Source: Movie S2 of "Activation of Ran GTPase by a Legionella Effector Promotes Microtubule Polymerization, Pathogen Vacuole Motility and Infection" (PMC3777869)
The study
Legionella pneumophila grows inside amoebae and macrophages in a membrane-bound Legionella-containing vacuole (LCV) and injects effector proteins into the host through its Icm/Dot secretion system. The authors study one effector, LegG1, which resembles a eukaryotic Ran activator in sequence, and test what it does in host cells.

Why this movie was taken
It films live Dictyostelium discoideum amoebae infected (MOI 10) with bacteria lacking legG1; Movie S1 is the wild-type counterpart. Green is calnexin-GFP, made by the amoebae, a marker of both the endoplasmic reticulum and the LCV. Red is DsRed, made by the bacteria. A grey image, probably transmitted light, is overlaid; the paper does not describe it. Single panel, confocal, cells under an agar overlay. Recording began about 2 h after infection, one image every 15 s for a stated 5 min; the file has 16 frames, about 15 distinct. No clock or labelled scale is visible in the frames seen; the caption gives a 1 µm bar.

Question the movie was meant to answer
Do vacuoles holding ΔlegG1 bacteria change position within the amoebae over these minutes, and if so how far and how fast?

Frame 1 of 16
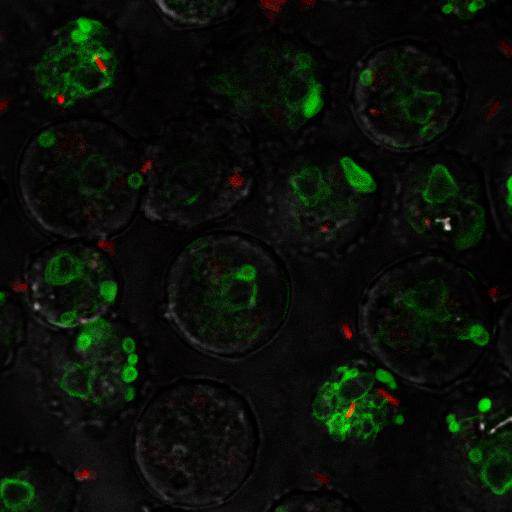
Dictyostelium amoebae are hosting *Legionella* that lack LegG1. Normally, Icm/Dot effectors divert the bacterium's phagosome from lysosomal delivery and recruit ER membrane, making a replication vacuole. Host vacuoles and vesicles commonly travel along microtubules, pulled by dynein and kinesin, within a crowded actin-rich cytoplasm. Ran, best known for nuclear transport and spindle assembly, also influences microtubules. LegG1 resembles a Ran activator, so the experiment probably asks whether vacuoles still travel without it.

About 2 h after infection, the amoebae vary in calnexin-GFP level. In many, calnexin outlines a large ring or polygon that is probably the nuclear envelope, continuous with the ER. Bright round bodies without bacterial signal are probably ER whorls or swollen ER from overexpression, so calnexin alone does not identify an LCV. The best LCV candidates are DsRed rods embedded in the dense ER networks of two strongly expressing cells; each cell also has a second bacterium at the network's edge, a long rod in one and a round profile, perhaps a rod seen end-on, in the other. Other rods lie between cells, evidently not internalized, and faint DsRed patches inside cells may be out-of-focus bacteria. Many amoebae are rounded with smooth outlines, suggesting little migration. One frame cannot show movement; later positions must be judged relative to each host's nucleus and cell edge.

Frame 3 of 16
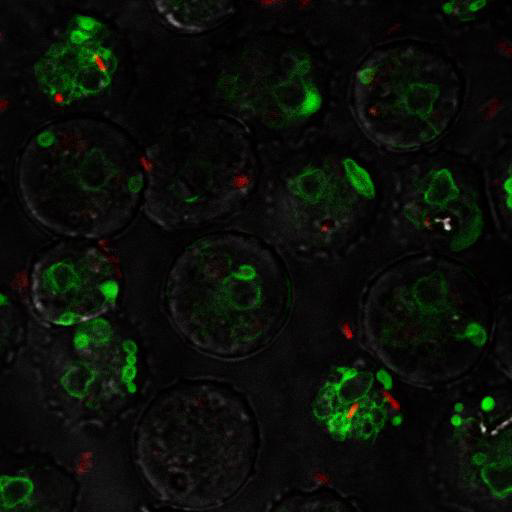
Over these 30 seconds, the bacteria inside the two dense ER networks stay essentially in place while the host membranes around them keep shifting. Each embedded rod keeps its position relative to neighbouring ER loops and the nucleus-like ring, with at most a slight tilt. The bacteria at the two networks' margins shift only slightly too, though the longer one also turns by about 15°. A vacuole hauled steadily by motors would be expected to leave its neighbours behind, and none does so yet. Tethering to ER, crowding or balanced motor pulling could each explain this.

The hosts are not inert: in one amoeba the calnexin-positive bodies close up into a tighter chain, and several probable nuclear envelopes change outline, though slight focus shifts may contribute. Bacteria between the amoebae also move and reorient, probably passively, so comparably small shifts inside cells are not evidence of transport. Half a minute is too short to exclude intermittent runs, or to assign immobility to LegG1 loss.

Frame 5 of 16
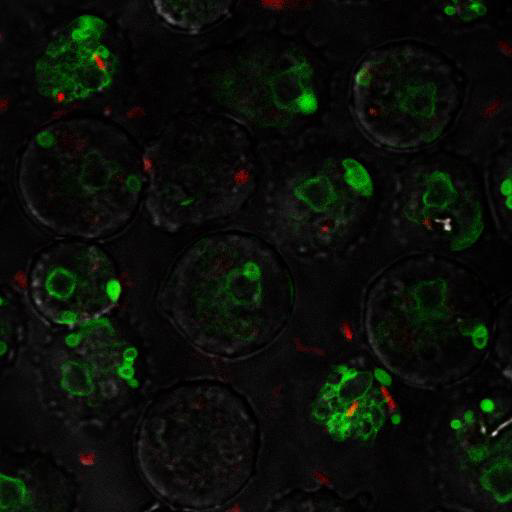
One minute in, the hosts keep remodelling their ER but still do not carry the bacteria enclosed in dense ER anywhere. Both rods embedded in the calnexin networks stay beside the same loops, displaced by far less than a bacterial length, and the rod at one network's margin swings by about 10°. Two small DsRed spots in other amoebae hold position, but a larger blurred one, near the edge of a calnexin-poor amoeba, hops about a third of a bacterial length within 15 s and then slips partly back. The outline of its host barely changes, so this bacterium, if it is internalized, is held more loosely than the others. It has no visible calnexin rim and cannot be called an LCV.

In the chain-bearing amoeba, one calnexin body fades from the row, by merging or leaving the focal plane, while a neighbouring round body becomes a cap. The central amoeba pushes out a small bulge, so its cortex is active. These hosts therefore look alive, which favours local restraint or lack of directed pulling over general arrest.

Between the amoebae, some bacteria appear or vanish within 15 s; besides drifting, as I suggested earlier, some may be swimming.

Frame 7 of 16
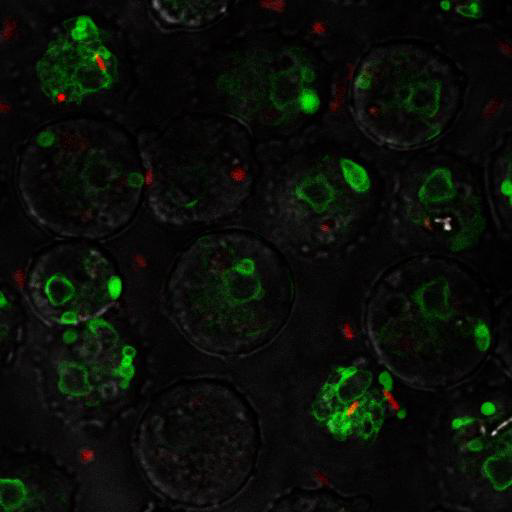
By 90 s, the amoebae still show no directed carriage of the enclosed bacteria. In the lower dense-ER cell, the marginal rod moves slightly outward, well under its own length, and the larger calnexin body at its inner end shifts along with it. The small calnexin body at its outer end moves separately, one frame later, and ends up closer to the rod. A vacuole pulled along a microtubule should separate from its neighbours; here the rod instead shares part of its motion with one of them. It may be wedged against or attached to that body, or the cell edge may be deforming locally. The rods inside both ER networks keep their places beside the same loops. The blurred DsRed spot in the calnexin-poor amoeba keeps making small hops, without a consistent direction.

The central amoeba has drawn its small bulge back in, and the calnexin body on its nucleus-like ring has shifted and now looks hollow. The cortex and ER are therefore still active, so general arrest remains an unlikely explanation for the stationary bacteria. Free bacteria keep appearing and vanishing between hosts, far more mobile than the enclosed ones.

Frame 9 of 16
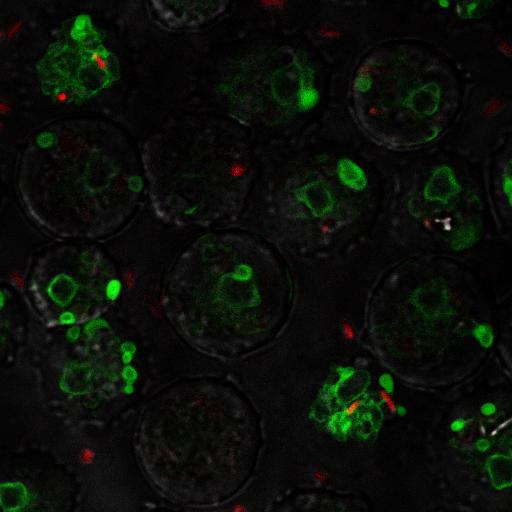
At two minutes, the hosts still give the enclosed bacteria no appreciable transport, and the marginal rod's shift proves reversible. In the lower dense-ER cell it swings outward by nearly 20°, then rocks back within 15 s, remaining between the same two calnexin bodies. This back-and-forth fits a vacuole held loosely at the network's edge and jostled by the cytoplasm or cortex; brief, opposing motor pulls could look similar. The embedded rods keep their neighbours, but the one in this cell has been turning gradually, by about 20° since the start, with a creep of roughly a quarter of its length. Its surroundings therefore give way slowly. The blurred DsRed spot in the calnexin-poor amoeba hops once more and pauses, while the two small DsRed spots in other amoebae stay put.

Host membranes rearrange more. The chain of calnexin bodies loosens into two pairs, so its earlier tightening was at least partly reversible clustering. In the upper central amoeba, a calnexin strand now appears to link the large body to material beside the nucleus-like ring, consistent with ER continuity, though a focus change could reveal it.

A faint DsRed patch brightens beside a calnexin body of the upper-right amoeba, where a weaker glow lay earlier; a bacterium coming into focus is likelier than fast vacuole transport.

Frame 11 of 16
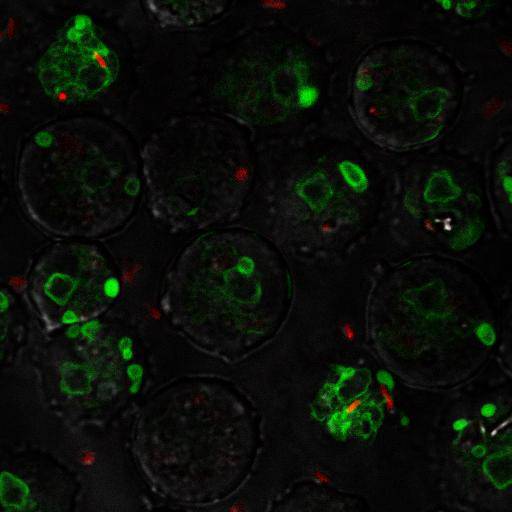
By two and a half minutes, the hosts still carry none of the bacteria held in the dense ER networks. In the lower dense-ER cell, the small calnexin body at the marginal rod's outer end drifts away by about half a bacterial length, while the rod tilts more upright and shifts slightly together with the larger body at its inner end. Attachment at the outer end is therefore unlikely; loose contact, or tethering on one side, fits better. The embedded rods keep their loops.

The blurred DsRed spot in the calnexin-poor amoeba creeps slightly toward the cell edge, but it has no visible calnexin rim, and the host outline also shifts, so it is not clear transport.

A free bacterium has settled against the edge of the central amoeba, where the host's margin bears a bright, refractile bump. This could be an early contact that leads to uptake, but no engulfment is seen. The same amoeba pushes out a small point elsewhere. Host membranes also remodel: the calnexin cap rounds into a compact body, and one pair in the former chain becomes comma-shaped.

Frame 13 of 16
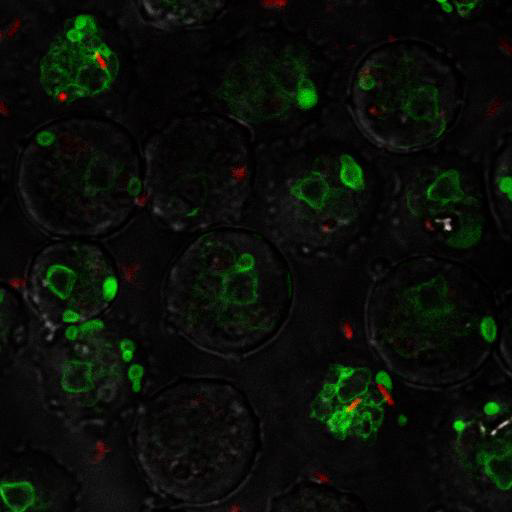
At three minutes, the hosts still carry none of the enclosed bacteria, and two shifts I reported last time begin to reverse. In the lower dense-ER cell, the marginal rod and the small calnexin body near its outer end both edge slightly back inward. The blurred DsRed spot in the calnexin-poor amoeba likewise retreats slightly from the cell edge. Small, reversing excursions fit confined jostling better than sustained motor-driven travel. The embedded rods keep their loops, while one free bacterium between hosts moves about a body length.

Forces are still acting inside these amoebae. In the cell above the former chain, the probable nuclear envelope goes from diamond to nearly round to a tilted polygon within 30 s; microtubules or actin may be pulling on it, although a focus shift could contribute. Just below, an irregular calnexin body stretches into a sausage shape, while the two pairs persist. The central amoeba withdraws its small point after frame 12, again showing a working cortex.

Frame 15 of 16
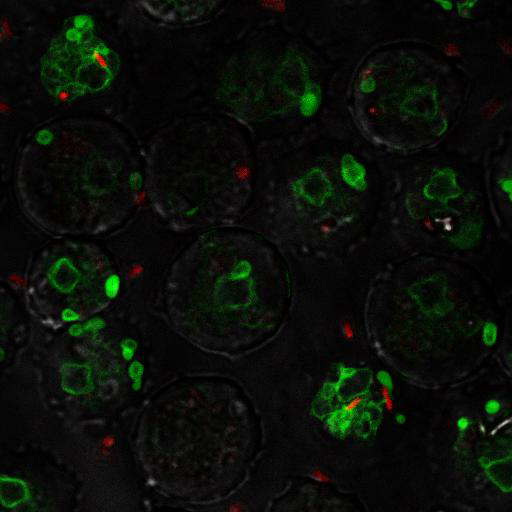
At three and a half minutes, the hosts still transport none of the bacteria enclosed in dense ER; the clearest change is a pivot. In the lower dense-ER cell, the marginal rod swings upright by about 15° between frames 14 and 15. Both of its ends move by a similar small amount, about a quarter of its length, so it turns near its middle and not around a hinge at the larger calnexin body. The small outer body jumps toward the rod and partly back over the same 30 s. This weakens the idea of tethering at one end and fits a rod rocking in a confined space, although a flexible link to the larger body remains possible. The embedded rods keep their neighbouring loops. In the calnexin-poor amoeba, the blurred DsRed spot creeps outward again by a fraction of a bacterial length, as expected of back-and-forth jostling.

Host membranes move more. Above the former chain, the probable nuclear envelope becomes irregular, then diamond-shaped; in the central amoeba, the hollow calnexin body flattens against the nucleus-like ring. Cytoskeletal forces probably deform these membranes, although focus may contribute. Such local forces evidently do not amount to sustained carriage of these bacteria; linking that to LegG1 loss requires the wild-type comparison.

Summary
*Legionella* normally injects Icm/Dot effectors that turn its phagosome into an ER-associated vacuole, which host motors could in principle move along microtubules. About 2 h after infection, two *Dictyostelium* amoebae hold ΔlegG1 rods within dense calnexin networks. These rods are the best LCV candidates, although their limiting membranes are not resolved. From 0 to 3.5 min they stay beside the same ER loops; one turns gradually by about 25° and creeps about 0.4 of its length. In that cell, a rod at the network's margin rocks back and forth by 10–20° between frames with little net travel. Both its ends move about equally, which suggests loose confinement more than a hinge at one end.

The hosts remain active. One chain of calnexin bodies tightens by 30 s and separates into two pairs by 2 min, probable nuclear envelopes change shape, and the central amoeba extends and retracts small protrusions. Bacteria between hosts come and go. Complete arrest is therefore unlikely, but these hosts are much quieter than those in the wild-type movie.

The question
The candidate ΔlegG1 vacuoles jostle, tilt and pivot, but show no sustained travel. The embedded rods shift by less than half a bacterial length in 3.5 min. Assuming a rod about 2 µm long, that is below roughly 1 µm, or under 0.3 µm/min net. The most mobile DsRed spot, blurred and without a calnexin rim, hops up to a third of a bacterial length per 15 s and ends about half a length from its start.

In the wild-type movie, rods in two hosts move about one bacterial length per 15 s, at times two, without settling in one direction. However, the wild-type hosts also churn as a whole: the calnexin pattern correlates only 0.54 from one frame to the next, against 0.93 here, and the gap persists after coarse smoothing. Greater vacuole movement there could come partly from host activity.

The movie answers partly: it clearly shows little net in-plane displacement for a few bacteria, and the contrast with wild type is large. Fifteen-second sampling could miss brief reversing runs, vertical motion is invisible, and the frames span less than the stated 5 min. Because host activity also differs, one movie of each cannot pin the difference on vacuole transport.

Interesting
1. The nucleus-like rings are angular and keep changing shape, such as diamond to round to polygon within 30 s. Microtubules or actin may be pulling on the envelope. I am moderately sure of the shape change, less of the cause, because focus may contribute. Test with a nuclear-envelope marker, z-stacks, and nocodazole or latrunculin.

2. The ΔlegG1 hosts are rounder and reorganize their ER far less than the wild-type hosts. LegG1 might affect the whole cytoskeleton, or the two samples may simply differ in health, compression under agar or imaging. I am confident of the difference, not of the cause. Test by measuring uninfected neighbours in each sample, and vacuole movement relative to the host's own ER and nucleus.

3. Both dense-ER hosts contain two bacteria, and their ER looks more compact than their neighbours'. Infection could reorganize ER, or strong calnexin expression could merely make it look so. Confidence is low, with two cells. Test by sorting hosts by expression and comparing uninfected, wild-type, ΔlegG1 and Icm/Dot-deficient infections.

